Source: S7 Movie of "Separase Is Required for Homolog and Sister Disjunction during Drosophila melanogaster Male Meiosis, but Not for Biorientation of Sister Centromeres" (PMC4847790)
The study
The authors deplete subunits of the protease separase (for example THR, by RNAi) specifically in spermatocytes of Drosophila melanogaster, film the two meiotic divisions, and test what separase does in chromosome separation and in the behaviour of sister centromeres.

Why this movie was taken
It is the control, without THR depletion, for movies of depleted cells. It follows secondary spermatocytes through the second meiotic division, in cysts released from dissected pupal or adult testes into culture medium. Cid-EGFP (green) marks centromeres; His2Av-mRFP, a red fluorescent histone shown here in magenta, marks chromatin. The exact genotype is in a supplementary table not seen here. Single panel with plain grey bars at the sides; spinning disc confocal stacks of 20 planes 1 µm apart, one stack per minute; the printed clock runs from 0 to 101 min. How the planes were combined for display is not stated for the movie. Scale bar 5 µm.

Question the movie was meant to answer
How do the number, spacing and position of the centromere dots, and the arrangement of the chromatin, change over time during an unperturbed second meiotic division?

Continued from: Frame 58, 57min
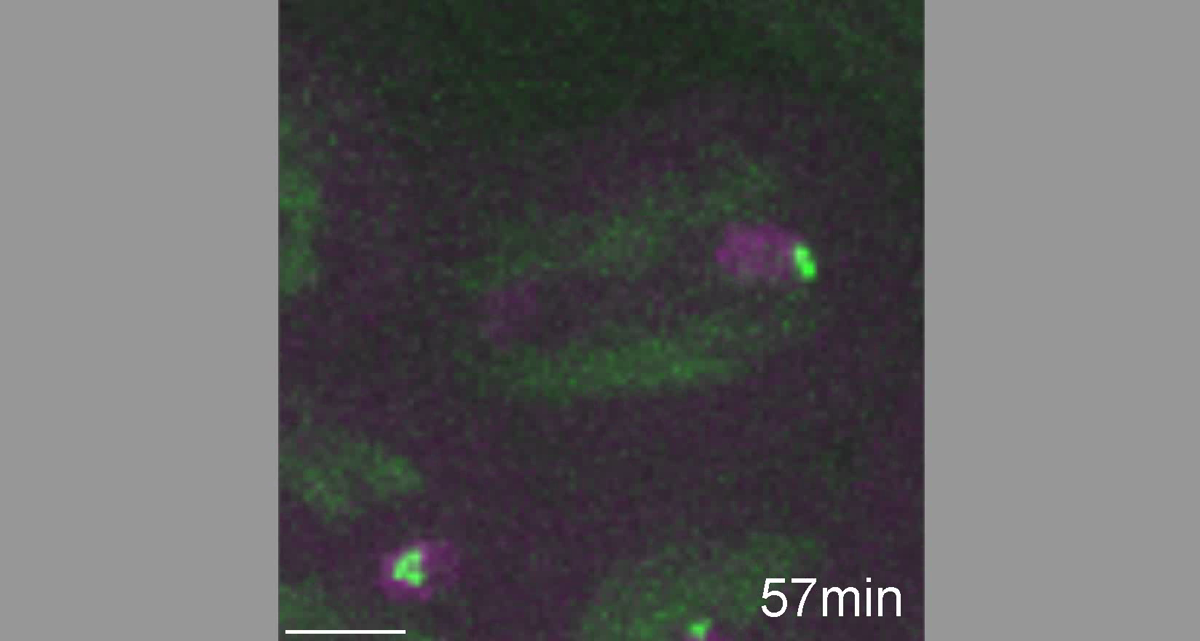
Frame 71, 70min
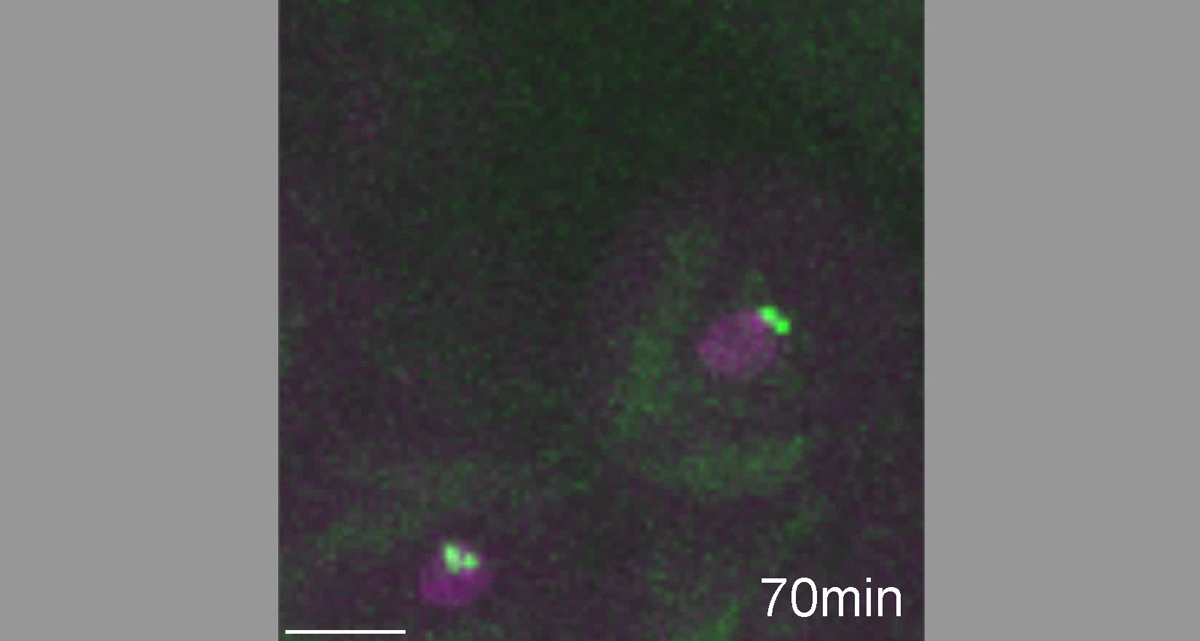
The secondary spermatocytes are dividing their cytoplasm and becoming round spermatids. By 58–60 min a rounded cell body about 15–16 µm across encloses the central cell's remaining nucleus, with a dim cleft between it and the fading sister half. The long cytoplasmic bands between the poles thin midway at 59–61 min, and by 64 min have become a short V around the remaining nucleus, narrowing toward its lost sister. Together these fit furrow ingression dividing the probable mitochondria between daughters, though tilting out of depth contributes and the contractile ring is unmarked. In other work this cytokinesis stays incomplete, leaving ring canals, and the mitochondria then gather into a compact nebenkern beside each spermatid nucleus (PMC8870657); none is evident here yet.

The central cell's chromatin rounds from an elongated mass into a smooth, roughly 3 µm nucleus by 70 min, supporting decondensation and probably envelope reassembly. Its centromeres remain a tight, two-lobed cap of about 1.5 µm; the four expected chromatids are probably overlapped. The cap turns with the nucleus, as does the neighbour's three-spot cluster, which swings from over the chromatin to its rim by 68 min. Centromere polarity therefore persists as nuclei reorient.

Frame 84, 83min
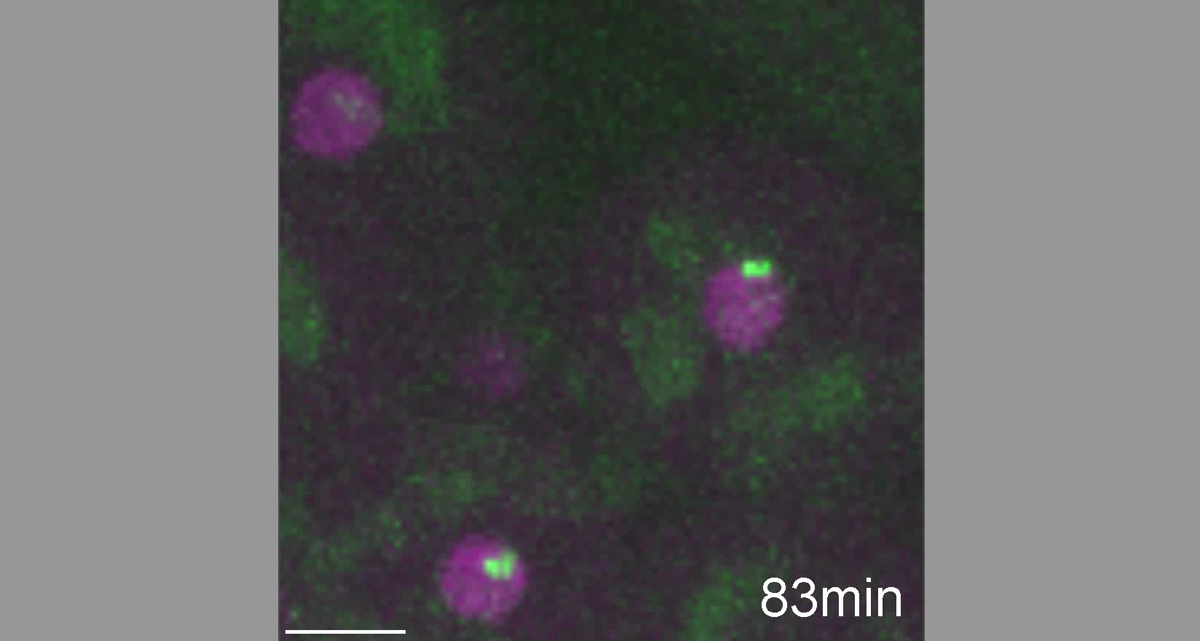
The products of meiosis II are reorganising into early spermatid nuclei. In the central cell, chromatin that was oval (about 3.4 by 2.7 µm) becomes a nearly round nucleus about 3.5 µm across. The neighbour's nucleus does the same, filling evenly with His2Av-mRFP. This fits continued decondensation and import behind a re-formed envelope, although focus may add to the brightness.

Centromeres stay grouped: the central cap remains a bar of about 1.3 µm at the nuclear rim, while the neighbour's three-spot cluster tightens and comes to lie over its nucleus. Neither disperses, so polarity outlasts division.

The central cell's long V of cytoplasmic signal persists until 76 min, then shortens and breaks into thicker patches, one about 3 by 4 µm beside the nucleus by 83 min. If these are mitochondria, they are probably leaving the spindle arrangement and aggregating toward a nebenkern; several patches suggest this is incomplete.

Two more round nuclei come into view, probably from other depths; the fainter could be the central cell's lost sister, but its identity is unproven.

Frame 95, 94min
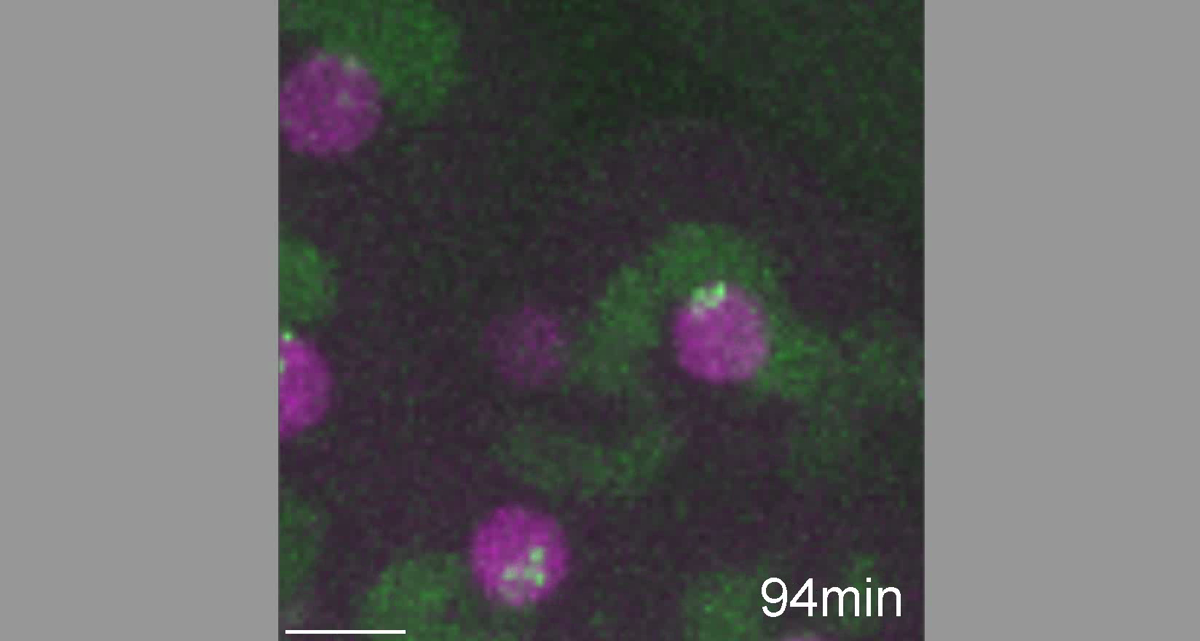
The early spermatid nuclei keep growing, and their centromeres begin to loosen from the tight anaphase II cluster. The central and neighbouring nuclei widen from about 3.5 to 4 µm with smooth, even His2Av-mRFP, consistent with continued import and decondensation.

In the neighbour, the compact Cid-EGFP cluster opens from 87 min into three clear spots and possibly four by 94 min, spanning nearly 2 µm. About four would match one centromere per chromosome after sister separation. The central cap resolves into smaller dots from about 92 min and now sits within the nuclear edge instead of protruding. Individual dots look dimmer, perhaps because they overlap less, though depth or bleaching could contribute. Polarity weakens but persists, much as the secondary spermatocytes' clusters loosened earlier.

The probable mitochondria gather around the central nucleus: separate patches move closer and join by 94 min into an arc over its centromere side. This fits aggregation toward a nebenkern, still without a single compact sphere.

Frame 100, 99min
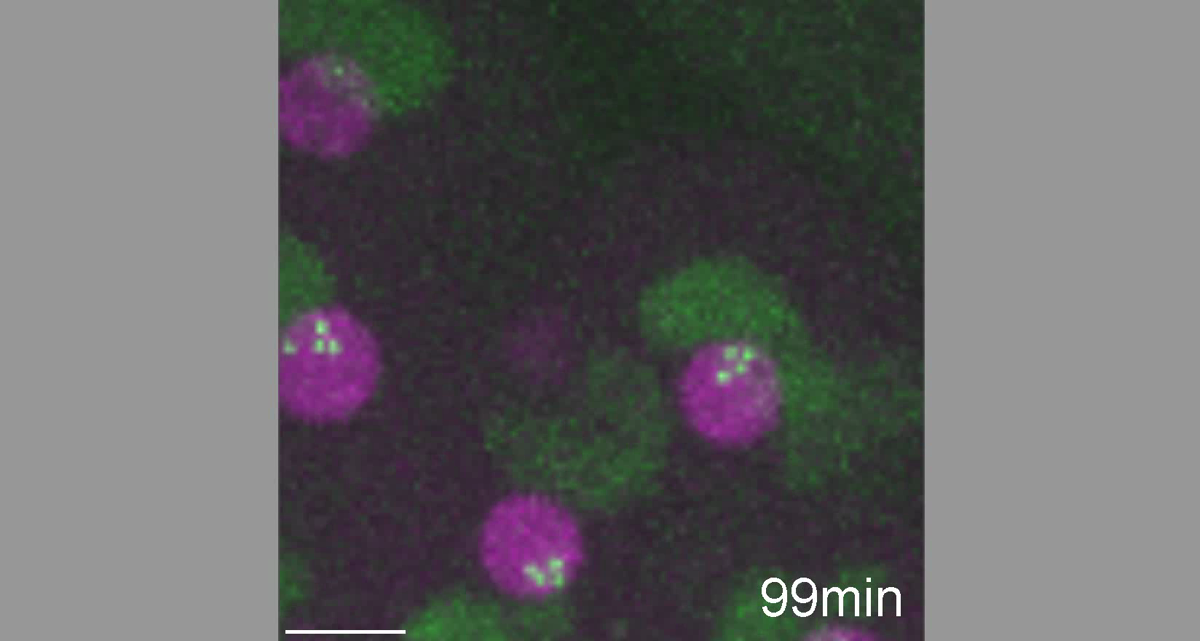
The early spermatids now show the expected result of meiosis II: single centromeres, about one per chromosome. The central cap, still mostly fused at 95 min, resolves into four Cid-EGFP dots by 99 min. The nucleus rotating into view at the edge also shows four, and the neighbour's cluster has about four. The secondary spermatocytes had four dots too, but each was a sister pair; here each is probably one former sister, so four per nucleus fits equal segregation. Dots remain within roughly 1.5–2 µm on one side of smooth nuclei slightly over 4 µm wide, so loosening is slow.

The probable mitochondria compact further, forming a smooth cap about 6 µm wide over the central nucleus's centromere side, resembling an assembling nebenkern. The unmarked centrosome could orient both. The arc described earlier was not one mass: its far arm separates and joins the patch between the central and neighbouring nuclei, so it may belong to another spermatid.

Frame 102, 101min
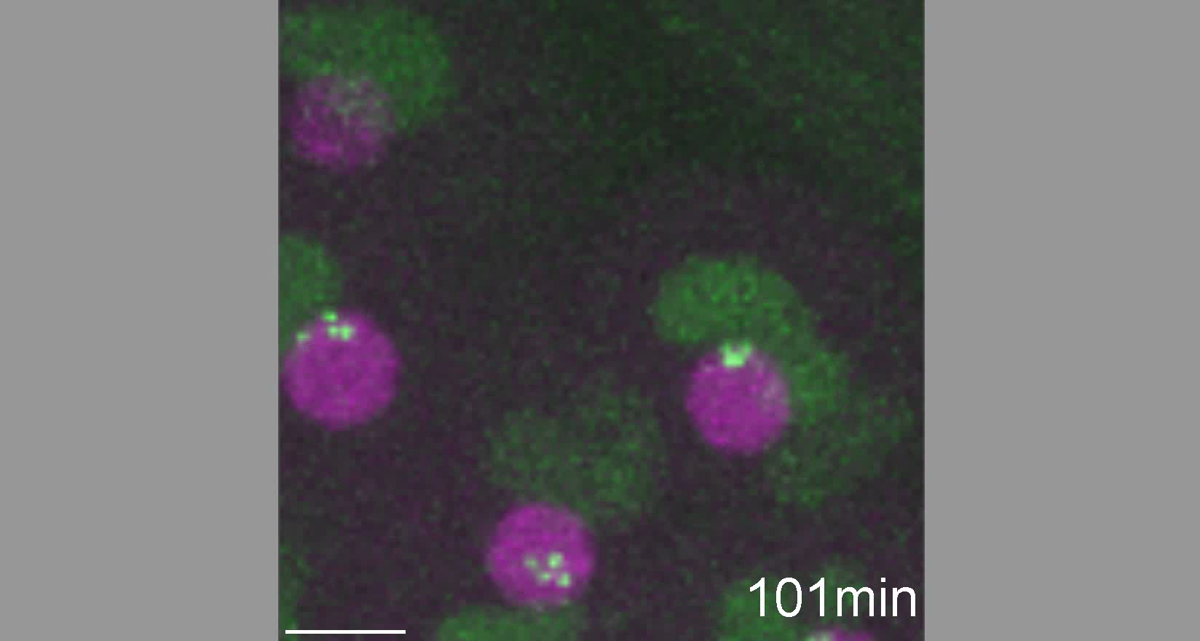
The spermatids end the movie with their centromeres still grouped on one side of the nucleus, and nuclear rotation now explains much of how those groups look. In the central nucleus, the four Cid-EGFP dots merge into a bar at 100 min and a compact cap at the rim by 101 min. The neighbour's group does the reverse, swinging from rim to face with about four dots still resolved, and the edge nucleus carries its dots to the rim. Regrouping within two minutes fits a flat patch turning edge-on better than real clustering, so the central cap's earlier "loosening" was probably partly a change of view. About four dots per nucleus remains the best count.

The central cap again faces the probable mitochondria, which curve down the nuclear side as a comma-shaped mass with a fainter patch beyond it. Nebenkern assembly is therefore incomplete. His2Av-mRFP stays smooth in nuclei about 4.3–4.7 µm wide, with no return to condensation.

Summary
Secondary spermatocytes must part the sister chromatids left joined after meiosis I. At 0 min each smooth nucleus held its centromeres on one side, probably a polarity inherited from anaphase I. Until about 20 min the central nucleus grew from roughly 5.5 to 6.8 µm and centromeres drifted apart, but sisters stayed together. Between about 19 and 28 min, cell by cell, diffuse His2Av-mRFP was lost and condensed chromosomes remained. Centromeres then moved rapidly and by 33 min stretched into aligned doublets, as expected when sister kinetochores attach to opposite poles. A plate of side-by-side pairs formed in the central cell at 40–44 min. At 45 min sisters were moving apart, and their groups reached about 13 µm by 50 min, with centromeres leading. The abrupt release fits separase cutting the last linkage, but neither the protease nor cohesin was imaged. A rounded daughter cell was distinct by about 60 min. Its chromatin rounded into an early spermatid nucleus that grew past 4 µm by 101 min, centromeres still grouped on one side.

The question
The movie answers this clearly for sequence and partly for exact counts and distances. Centromere number goes from four dots per nucleus (0 and 18 min), each a sister pair, to four aligned bars (33 min) and pairs whose clearest sisters lie about 0.6–0.9 µm apart (40–44 min), then two polar groups (46–52 min), and finally about four dots per spermatid (99–101 min), probably single sisters. Position changes from one-sided, to a central plate, to caps at the poles. Chromatin goes from smooth to condensed, splits without a visible lasting bridge, then smooths again. Nuclear rotation, overlap and unknown depth blur late spacing, and the central cell's second daughter was lost from view. This control cannot itself show that separase is required; in the companion THR-depleted movie, chromatin stays bridged between the daughters instead.

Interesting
1. Centromeres stay polarised after division, and the final central cap faces the presumed mitochondria. In other work, spermatid mitochondria gather around the basal body at one side of the nucleus (PMC8870657). A centrosome-linked tether could orient both, or polarity could simply be inherited. Grouping is well supported; a tether is a guess. Label centrosomes and the nuclear envelope, then depolymerise microtubules or disrupt nuclear-envelope linkers after telophase.

2. Cells enter division minutes apart, yet three take a similar 22–25 minutes from loss of diffuse histone to anaphase. Entry may be set locally. The later interval is partly set by the spindle checkpoint: in *mad2* mutants it shortens by about 10 minutes (PMC5957430). Three cells make the constancy tentative. Measure many cells with a cyclin B reporter, with and without *mad2*, and ask whether the spread widens without the checkpoint.

3. Diffuse cytoplasmic signal forms bands along the dividing cell, then compacts beside spermatid nuclei by 99–101 min. It could show mitochondria being shared between daughters before nebenkern assembly, as known from other work (PMC8870657). The rearrangement is clear, its identity only probable. Image a mitochondrial marker, unlabelled testes for autofluorescence, and *fuzzy onions* mutants, which lack normal mitochondrial fusion at this stage.

